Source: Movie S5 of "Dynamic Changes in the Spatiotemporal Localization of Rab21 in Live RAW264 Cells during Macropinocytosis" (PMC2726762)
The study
The authors film live RAW264 mouse macrophages to ask whether Rab21, a membrane-trafficking protein, has a part in macropinocytosis. In this process ruffles of the cell surface curve into cups and close into large fluid-filled vacuoles called macropinosomes. They compare Rab21 with other markers in the same cells.

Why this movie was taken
Rab21 is a close homologue of Rab5, an early endosome protein already known to be found on macropinosomes, so the two were expressed together. The cell carries CFP-Rab21 (shown red) and YFP-Rab5 (shown green); overlap appears yellow. Cells were serum-starved for 2 h and stimulated with M-CSF, which enhances ruffling and macropinocytosis. Left panel: phase contrast. Right panel: the merged fluorescence of the same field. Images were taken by widefield (epifluorescence) microscopy, one set every 10 s; many movie frames are repeats. The two frames seen show no clock or scale bar, and the time of M-CSF addition is not marked.

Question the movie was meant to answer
Where and when do Rab21 and Rab5 appear as macropinosomes form and age, and how do the two compare?

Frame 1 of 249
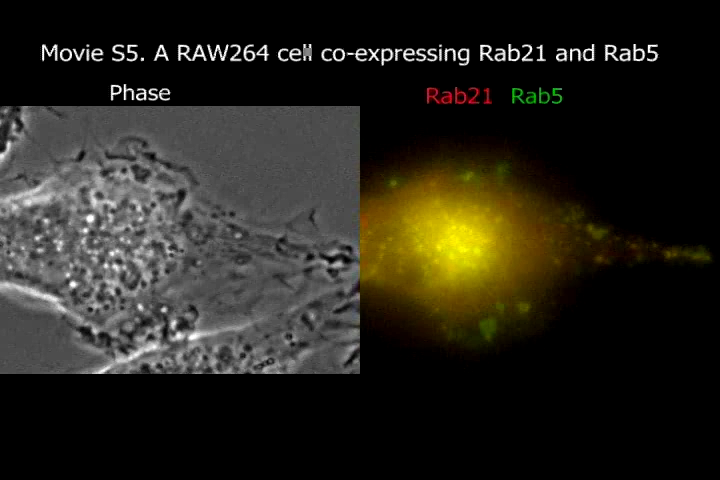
This macrophage drinks its surroundings by macropinocytosis. M-CSF receptor signalling normally drives actin to push up membrane ruffles, which curve into cups and seal into macropinosomes; these then move inward, shrink, fuse and mature toward lysosomes. Rab GTPases help set that identity: in their GTP-bound form they sit on membrane and recruit effectors. Rab5 is known to act early, promoting fusion and PI(3)P production. Whether its relative Rab21 arrives with it, or later, is what the paired reporters will test.

The cell is already well spread, with dark, folded ruffles along two opposite margins and a long tapering process. Its body is packed with phase-dense granules and small phase-bright vesicles, probably a mix of endosomes, lysosomes and older vacuoles, but no large, clear macropinosome stands out yet. Rab21 and Rab5 overlap most strongly in the central cell body, consistent with a shared perinuclear endosome pool, although widefield light from this thick region and soluble Rab exaggerate the overlap. Toward the margins, several patches carry mostly Rab5, including a larger one near a ruffled edge, and small Rab-positive puncta line the process. These patches could be young macropinosomes or clustered early endosomes; a single frame cannot say, nor give the order of recruitment.

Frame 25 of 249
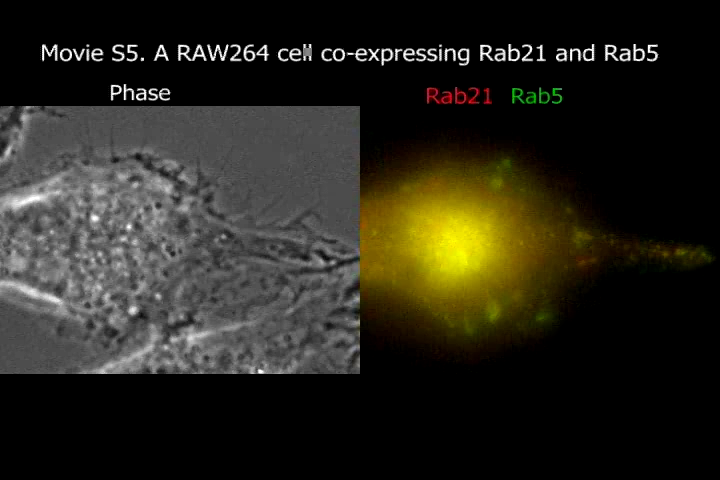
The macrophage is probably finishing a small macropinosome beneath its lower margin, although sealing is not seen. The largest Rab5-rich patch there becomes compact, drifts inward and looks briefly ring-like while a phase-bright vesicle takes shape over it and the ruffle beside it breaks up. Rab5 on this patch rises by about a third, but Rab21 nearly doubles, so Rab21 is probably joining membrane that already carries Rab5. Cytoplasm thickened within a ruffle should raise both reporters together rather than shift their balance. The last image is softer in focus, so the vesicle's final size is uncertain.

On the upper margin the broad folds flatten into a narrower dark rim with thin spikes, probably filopodia or retraction fibres, and no cup forms. Actin-driven protrusion there is probably turning over, with membrane settling back rather than sealing. Another Rab5-rich patch is evident closer to the process by the end.

Near the base of the process, a small elongated structure carries mostly Rab21, so the two Rabs do not mark identical compartments, although movement between sequential exposures could add to the separation.

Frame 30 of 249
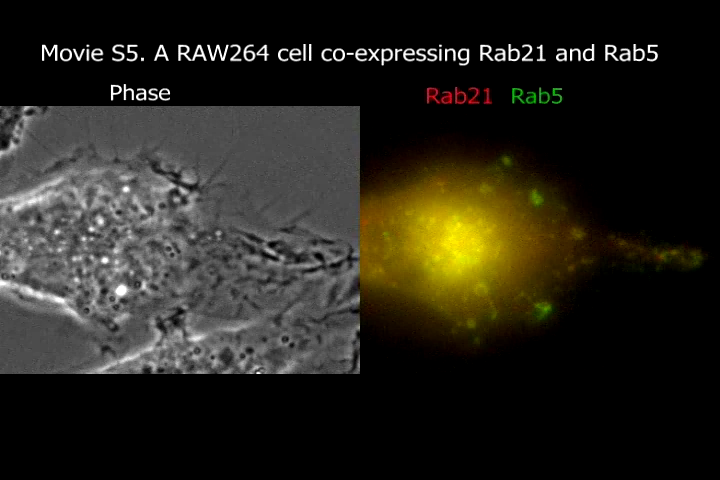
The macrophage now holds a large fluid-filled vesicle beneath its lower margin while the margins ruffle again, although no cup closure is visible. The vesicle is bigger, brighter and deeper in the cell than the one seen earlier over the largest Rab5-rich patch, and a faint ring carrying both Rabs surrounds it. If it is the same vesicle, both Rabs have dimmed by about a fifth with little change in balance, which would fit inward movement without selective Rab5 loss. The whole cell changes more in this step than its earlier pace allows, and the process tip retracts abruptly, so time points are probably missing and identity cannot be confirmed. Sharper focus also contributes.

Beneath a compact fold on the upper margin, a small dark-rimmed vesicle now coincides with a distinct Rab5-rich patch. Rab5 may be gathering on a newly internalised vesicle, or an endosome may have moved into focus. Another patch brightens beside the lower ruffle. Rab21 is also present at both sites, but at only about half the Rab5 level, so Rab5 may precede it there; the order is still unproven.

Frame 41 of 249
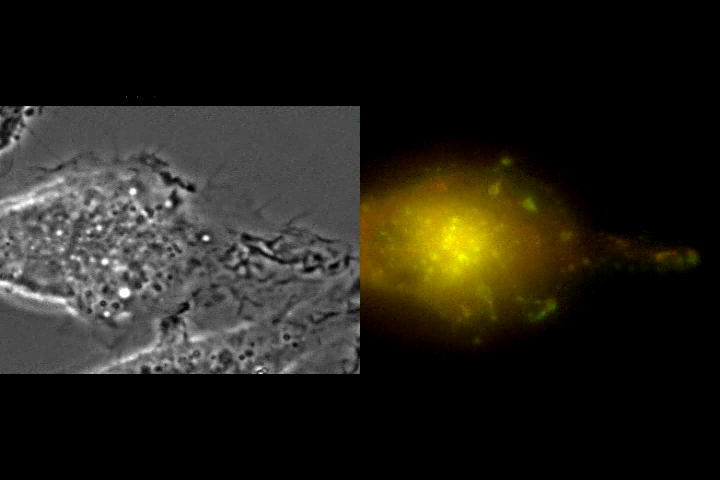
Two Rab5-rich sites are shifting toward a mixed membrane, the balance expected as endosomes mature. Beneath the upper fold, the patch moves inward with its vesicle; Rab5 on it falls by about a sixth while Rab21 rises by about a quarter, so Rab21 is probably joining as Rab5 leaves. Beside the lower ruffle, the patch stretches out and loses about a third of its Rab5 while Rab21 stays level. Both changes remain after local haze is allowed for, and the cell body keeps its own balance, so central haze alone does not explain them.

At the base of the process, a small phase-bright vesicle and a faint patch carrying both Rabs shift together toward the cell body while the vesicle looks brighter. Their directed shift fits retrograde transport, probably on microtubules, although flow with the retracting edge could also carry them. A nearby mixed patch travels with another phase-bright vesicle, but slightly outward, so movement is not uniformly central. The large phase-bright vesicle barely advances, giving no support to inward transport of that one.

Ruffles fold more thickly along the process; no cup closure is visible.

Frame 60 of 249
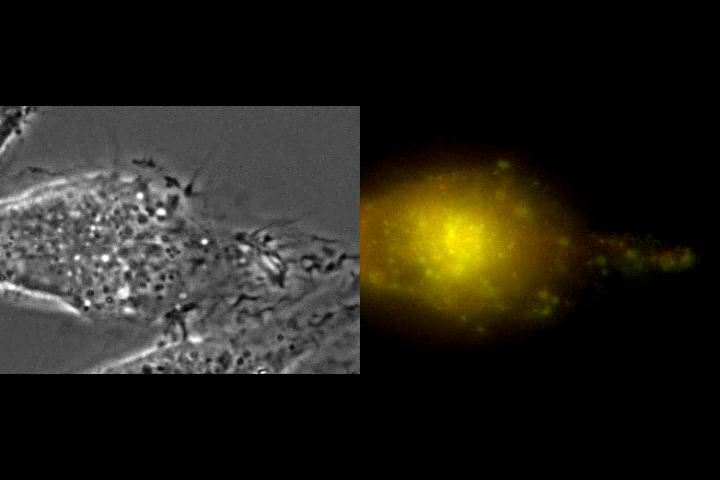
Two sites carrying Rab5-rich membrane, beneath the upper fold and beside the lower ruffle, are losing early-endosome identity. The vesicle under the compact fold persists, drifting slightly inward and ending larger and brighter in phase, while its matched patch fades to a mixed spot. Rab5 there falls by more than a third and Rab21 by about a quarter. The lower patch shows the same unequal decline as it resolves into separate puncta, probably by fission or dispersal of clustered endosomes. Rab5 is therefore leaving faster than Rab21, although neither site becomes Rab21-dominated. Release of Rab5 during maturation would fit, as in Rab5-to-Rab7 conversion elsewhere; focus drift should dim both alike. The mixed patch over the neighbouring vesicle also fades, though that vesicle remains.

The large phase-bright vesicle stays put and finally loses its crisp outline, through either deformation or defocus.

Ruffles on the upper margin thin and fragment, while those on the process gather into broad, parallel folds. Rab5-rich puncta now lie beneath these folds, a plausible uptake site, but no macropinosome is seen to seal.

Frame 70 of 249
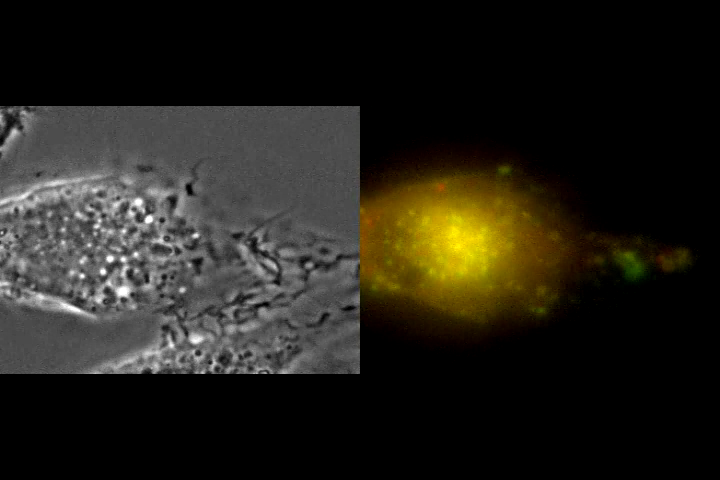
Rab5 is gathering beneath the broad folds on the process, the plausible uptake site noted before. Scattered puncta there give way to one Rab5-rich patch, which becomes larger and brighter while the parallel folds persist above it. Rab21 shows no comparable rise, and a folded membrane thickening the cytoplasm should raise both reporters, so selective Rab5 recruitment or clustering of Rab5-positive endosomes is more likely. A forming macropinosome would fit, but no clear, round vacuole appears, so sealing remains a guess. If it is one, Rab5 is arriving ahead of Rab21.

Near the upper margin, a small punctum stays mostly Rab21-positive, again showing that some compartments carry little Rab5. The phase-bright vesicle at the process base creeps toward the cell body, extending its earlier inward movement. The large phase-bright vesicle regains its crisp outline without moving, so its earlier blurring was probably defocus rather than deformation. By the lower ruffle, the Rab5 puncta mostly dim, while fine folds spread over the cell's lower surface.

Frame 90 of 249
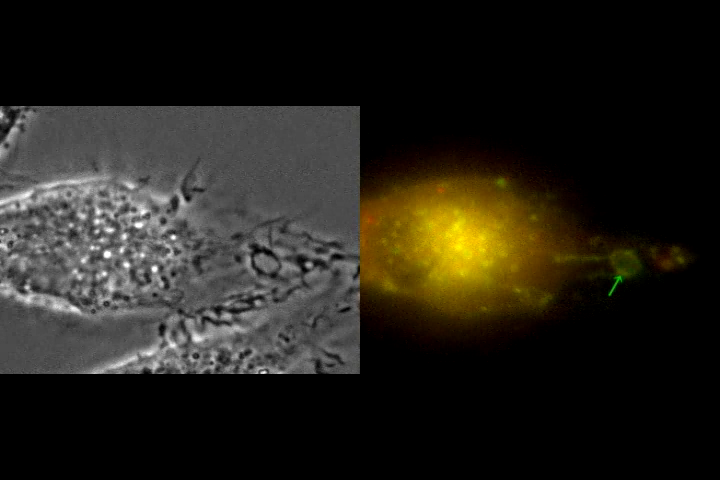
The macrophage now appears to have made a macropinosome on the process, supporting the uptake site suspected earlier. The parallel folds first form an elongated loop, then round up into a dark-rimmed vacuole. Beneath them, the Rab5-rich patch opens into a ring well before the phase outline becomes round. The authors' arrow tracks this structure, and the ring favours Rab5 on its limiting membrane over a cluster of endosomes. The rounding probably reflects release from the folded actin cup, but the moment of sealing cannot be seen.

Rab21 is now joining the ring. Its signal above the nearby cytoplasm rises by about two-thirds, beginning while Rab5 is still at its maximum; Rab5 then falls by about a fifth, so fading of Rab5 or spillover between reporters cannot explain the shift. Rab21 recruitment follows Rab5 here, as reported for macropinosomes in this cell line, where it lags by about a minute (PMC4179697).

Thin Rab-positive tubules also lengthen between the vacuole and the cell body. They could be recycling membrane drawn out along microtubules, or endosomes arriving to fuse. Beneath the lower margin the large phase-bright vesicle spreads and disappears, by defocus, collapse or fusion.

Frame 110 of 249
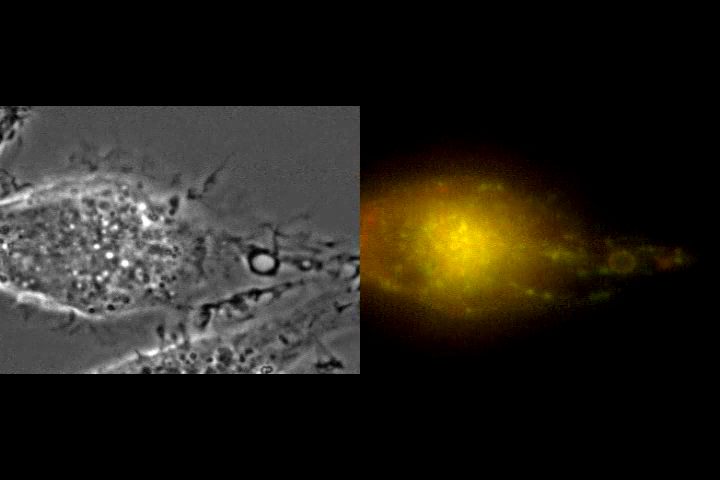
The macropinosome on the process is rounding up and maturing. Its outline goes from slightly oval to nearly circular, and its lumen turns phase-bright inside a thick dark rim, as expected of a sealed, fluid-filled vacuole whose membrane has been freed from the actin folds. It barely moves inward.

Rab21 holds steady on the ring after its earlier rise, while Rab5 falls by about a fifth, so by the end the two are nearly balanced. In this interval Rab5 loss, not further Rab21 gain, shifts the membrane's identity. The two Rabs overlap on the sealed vacuole rather than swapping at once.

The tubules running toward the cell body give way to separate puncta between it and the vacuole, perhaps by fission into transport carriers. A fresh Rab5-rich patch appears beneath the lower folds of the process, possibly another uptake site, but no ring is resolved. The two vesicles near the upper margin come into contact and turn phase-bright, without strong matching Rab enrichment. They still look like two bodies at the end, so docking or a focus change fits better than completed fusion.

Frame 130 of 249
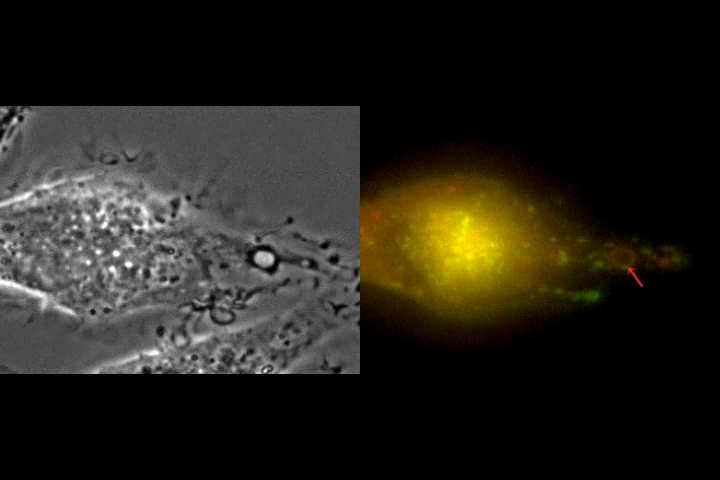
The macropinosome on the process is passing from a mixed to a Rab21-dominated membrane, because Rab5 is leaving. Its vacuole stays in place with a phase-bright lumen that ends about a tenth smaller in area, so loss of Rab5 does not reflect loss of the compartment. Rab5 on the ring falls by about a third or more, while Rab21 holds and edges upward at the end. Rab21 therefore outlasts Rab5 here, the clearest evidence so far for staggered occupancy; bleaching of the Rab5 reporter is unlikely, since Rab5 brightens at a nearby site at the same time. The slight shrinkage probably reflects fluid loss and membrane retrieval by small carriers, but focus could contribute. Farther out, a small phase-bright vesicle coincides with a persistently Rab21-rich spot, perhaps another vacuole at this stage.

Meanwhile the lower folds of the process strengthen the case for a second uptake site. The ruffles curl into loops as the Rab5 patch beside them brightens and elongates, then concentrates at its outer end. Rab5 more than doubles there; Rab21 also climbs but stays at little over half the Rab5 level. Neither a Rab5 ring nor sealing is visible.

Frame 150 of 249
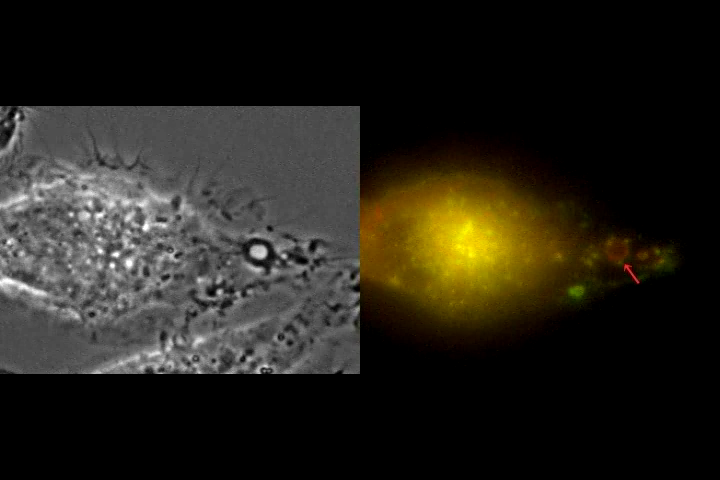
Rab21 reaches its highest level on the marked macropinosome while Rab5 stays low. Rab21 on the ring rises by about a fifth as the phase-bright lumen shrinks by a further tenth, so true accumulation, or concentration on a shrinking membrane, adds to its dominance. Rab5 remains mostly in puncta beside the vacuole. The vacuole begins to edge inward as the process tip retracts. The smaller Rab21-rich compartment farther out moves steadily toward it; vacuoles at the same stage may be converging for fusion, but they remain separate, and retraction of the process may contribute.

The second uptake site now yields a small macropinosome. The looped ruffles collapse into irregular fragments, the elongated Rab5 patch rounds up and shifts toward the cell body, and a small phase-bright vesicle appears within it. Both Rabs show a small ring there at times, although sealing itself is not seen. Rab5 still leads, but Rab21 rises by about a third while Rab5 gains only about a tenth, so Rab21 is joining here too. The upper margin meanwhile extends spikes and fresh, thin ruffles.

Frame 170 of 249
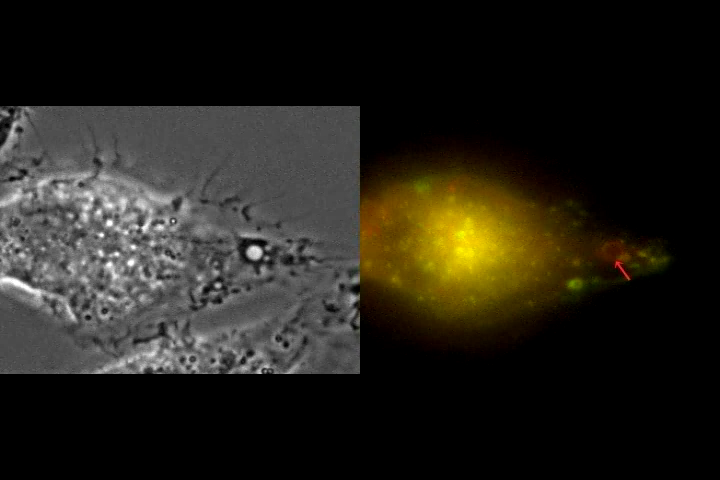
The marked macropinosome keeps its Rab21 while the last clear Rab5 leaves. Rab5 on the ring falls to less than half, but Rab21 above the nearby cytoplasm stays close to its peak, so the membrane is now at its most Rab21-dominated. The ring looks fainter mainly because the surrounding cytoplasm brightens and the lumen shrinks slightly, to a size it then holds. The smaller Rab21-rich compartment moves up against the vacuole's outer side. Its signal blends with the ring, yet its phase-bright body stays separate, which fits docking without visible fusion.

The second-site macropinosome shows a small ring carrying both Rabs, matching a phase-bright vesicle beside the collapsed folds. Rab5 stays high while Rab21 rises by about a fifth to a peak partway through the interval, then eases, so Rab21 is arriving on a membrane that has not yet lost Rab5, as on the first vacuole.

Ruffles on the upper margin retract to a smoother rim with spikes. A fresh Rab5-rich patch appears beneath it, near a separate, persistent Rab21-rich punctum, possibly marking further uptake.

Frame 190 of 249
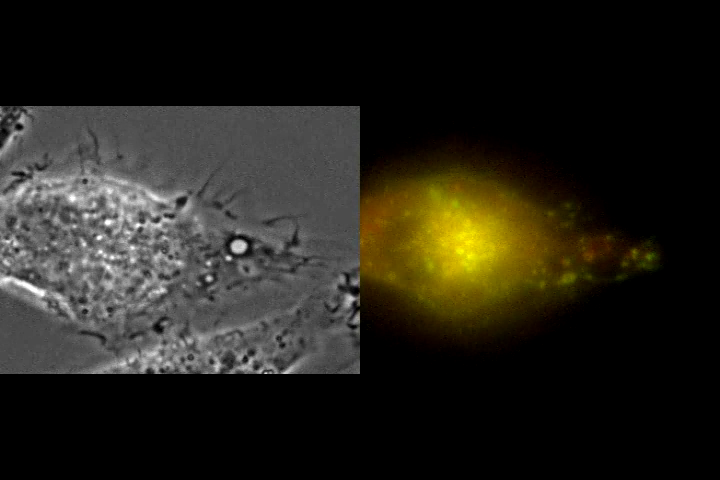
The marked macropinosome is losing Rab21 as it travels inward faster than before. Rab21 on its membrane falls by about a third over the last few images and Rab5 stays low, with no renewed recruitment, while the vacuole keeps its phase-bright lumen and its size. It covers about one lumen diameter toward the cell body. Microtubule motors probably help, but the tip of the process also retracts, so bulk flow may contribute.

The small phase-bright vesicle docked on the vacuole's outer side slips past it and then lies against its inward face, still distinct. A spot with the same Rab21-rich balance accompanies it, so it is probably the Rab21-rich compartment that approached earlier. Contact without merger again suggests docking.

The second site's vesicle remains phase-bright as Rab5 on it falls by about a quarter and Rab21 by about a tenth, leaving a dimmer, more mixed spot. Rab5 is leaving first here as well. The surrounding folds clear. Beneath the upper margin, the recent Rab5 patch fades without a matching vacuole, so it gives no support for uptake there.

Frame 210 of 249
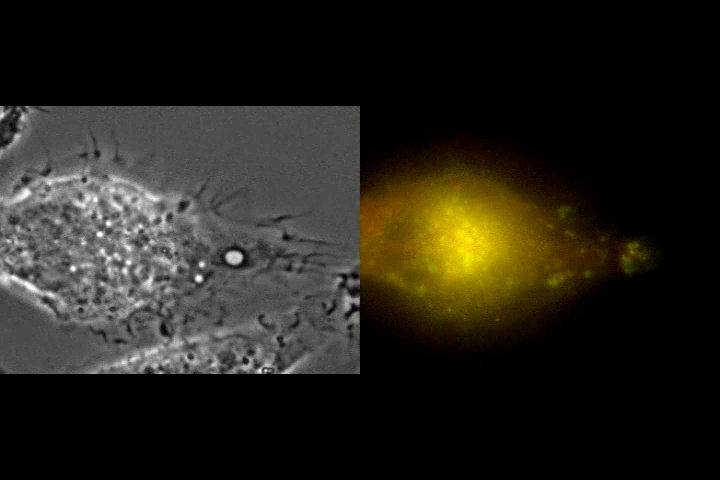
The marked macropinosome now looks like a late vacuole that has shed most of both Rabs. Its Rab21 falls further, to well under half its peak, while the lumen stays the same size and phase-bright, so Rab21's stay is also transient. Bleaching is unlikely to explain this, because Rab21 elsewhere in the cell keeps its brightness. In other work Rab21 likewise leaves macropinosomes before the lysosomal protein Lamp1 accumulates (PMC4179697). The vacuole's inward movement slows to a small shift, and it ends slightly oval along the process, perhaps stretched by motors or by the narrowing cytoplasm.

The small vesicle against its inward face separates and moves ahead toward the second-site vesicle, so that contact was probably transient docking rather than fusion. The second-site vesicle also moves inward and becomes larger and brighter in phase. Both Rabs hold nearly steady on it in an almost even mix, with mixed and Rab5-rich puncta clustered around it, so its Rab loss pauses while the first vacuole's continues.

At the process tip, scattered Rab5-rich puncta draw into a compact, partly ring-like group, and another patch coalesces near the upper side of the process base. Both could be fresh uptake or clustered endosomes; neither has a clear matching vacuole.

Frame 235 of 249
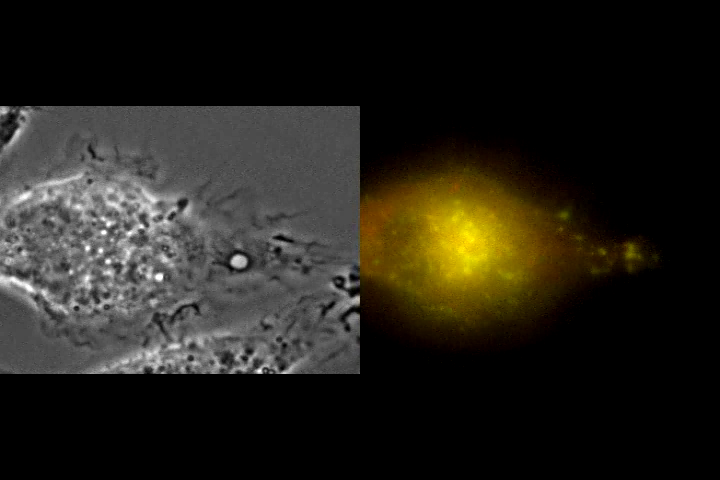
The second-site macropinosome is being carried into the cell body, possibly after fusing with its small neighbour. The two phase-bright vesicles come close and only one bright vesicle continues, which fits fusion. However, that vesicle had already enlarged while the two were still distinct, and a faint spot remains beside it briefly, so one passing out of focus would explain the images about as well. The remaining vesicle then runs inward by about twice the marked vacuole's diameter before slowing. A patch carrying both Rabs in nearly equal balance, at times ring-like, travels with it before blending into central haze, so both Rabs are on this vesicle. Continued Rab5 would favour fusion, since its effectors tether early endosomes.

The marked macropinosome stops moving inward, drifts slightly outward and rounds up, so inward transport is not continuous. Mixed and Rab5-rich puncta gather around it in a broken arc. These could be docking endosomes or Rab-positive patches on its membrane; a uniform ring does not return.

At the tip, the Rab-positive group persists, more mixed, without a clear vacuole. Thin sheets and ruffles spread again from both margins of the body, so protrusion continues.

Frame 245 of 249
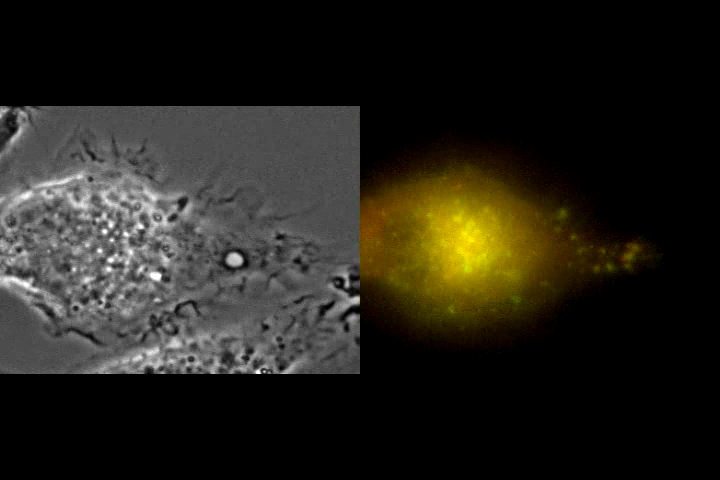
The macrophage is still building ruffles, as sustained macropinocytosis requires. A long fold lengthens along its lower margin, a neighbouring branched fold curls into small loops, and spikes multiply on the upper margin. A small Rab5-rich punctum lies beside the looped fold by the end, a possible early uptake site, but no cup closes there.

The marked macropinosome makes a small inward step early, then stalls with its size and phase-bright lumen unchanged. Scattered Rab-positive puncta remain around it without re-forming a ring, so they are more probably neighbouring endosomes than renewed Rab recruitment. The second-site vesicle hesitates, then shifts inward and elongates toward the cell body, perhaps pulled by motors or joined by an unresolved neighbour.

At the process tip, the compact Rab-positive group breaks into separate puncta, some now Rab21-rich. With no matching vacuole, dispersing endosomes explain this better than fresh uptake, though the shift could be Rab5 leaving before Rab21 again.

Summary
This macrophage takes up fluid by folding actin-rich ruffles into vacuoles, whose membranes then change identity as Rab GTPases bind and leave. Times are movie frames. A new image appears about every five frames, which at one set per 10 s makes 20 frames roughly 40 s; time points are probably missing between 25 and 30.

Through frame 60, ruffles rose and collapsed at the margins without visible cup closure, but a small phase-bright vesicle formed over a Rab5-rich patch by 25. Between 60 and 70, Rab5 gathered beneath broad folds on the process. By 90 the patch had opened into a ring, Rab21 was joining it, and the folds had rounded into a vacuole, although sealing itself was not seen. The ring was evenly mixed by 110 and mainly Rab21 by 130. Rab21 stayed near its peak from about 140 to 175 while the lumen shrank by about a third from 110 to 170, then faded by 210. The vacuole outlived both signals. It edged inward from about 145, moved faster between 175 and 195, then mostly stalled. A second, smaller macropinosome formed Rab5-first (110–150), gained Rab21 (130–160) and moved into the cell body by 235. Ruffling continued at the end.

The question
The movie answers this well for one vacuole. On the marked macropinosome, Rab5 comes first, rising about fourfold beneath the folds (60–70) and peaking until about 80. Rab21 rises while Rab5 is still high (70–90), roughly half a minute behind. Rab5 then falls by more than half (90–130) while Rab21 holds and climbs a little further, and Rab21 itself declines only after about 175. The two stays overlap but are staggered, and both are transient. Other work from this cell line gives the same order, with Rab21 about a minute behind Rab5 and ahead of Rab7 (PMC4179697).

The second site and three early patches near the margins show the same shift from Rab5-rich toward mixed, but none becomes Rab21-dominated. Whole-cell brightness stays steady, so bleaching is not the main cause; focus may still contribute. Display intensities do not give amounts of protein, and the moment of sealing is unknown. Separate calibrated channels with a fluid dye, across many macropinosomes, would settle the timing.

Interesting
1. The marked vacuole moved inward fastest (175–195) as Rab21 was leaving. Rab loss might permit motor recruitment, but it had already edged inward at peak Rab21 (145–160), and the process tip was retracting throughout. Confidence is low. Tracking many vacuoles with a microtubule marker, with and without nocodazole or Rab21 depletion, would test it.

2. Rab5 gathered beneath the folds before a round vacuole was visible (60–90). Rab5 may join the cup before sealing, or Rab5 endosomes may cluster there. Confidence is moderate for the timing, low for the mechanism. Confocal or TIRF imaging with a membrane-impermeant dye or pH-sensitive surface probe could time closure.

3. A small Rab21-rich vesicle docked on the marked vacuole, slipped past it and left (165–210) without merging, whereas the second-site vesicle, which still carried Rab5, may have fused with that same neighbour (210–220). Rab5 may keep vacuoles fusion-competent. Confidence is low, since overlap and focus mimic fusion. Two-colour dextran mixing in 3D, with dominant-negative Rab5 expressed after uptake, would test this.

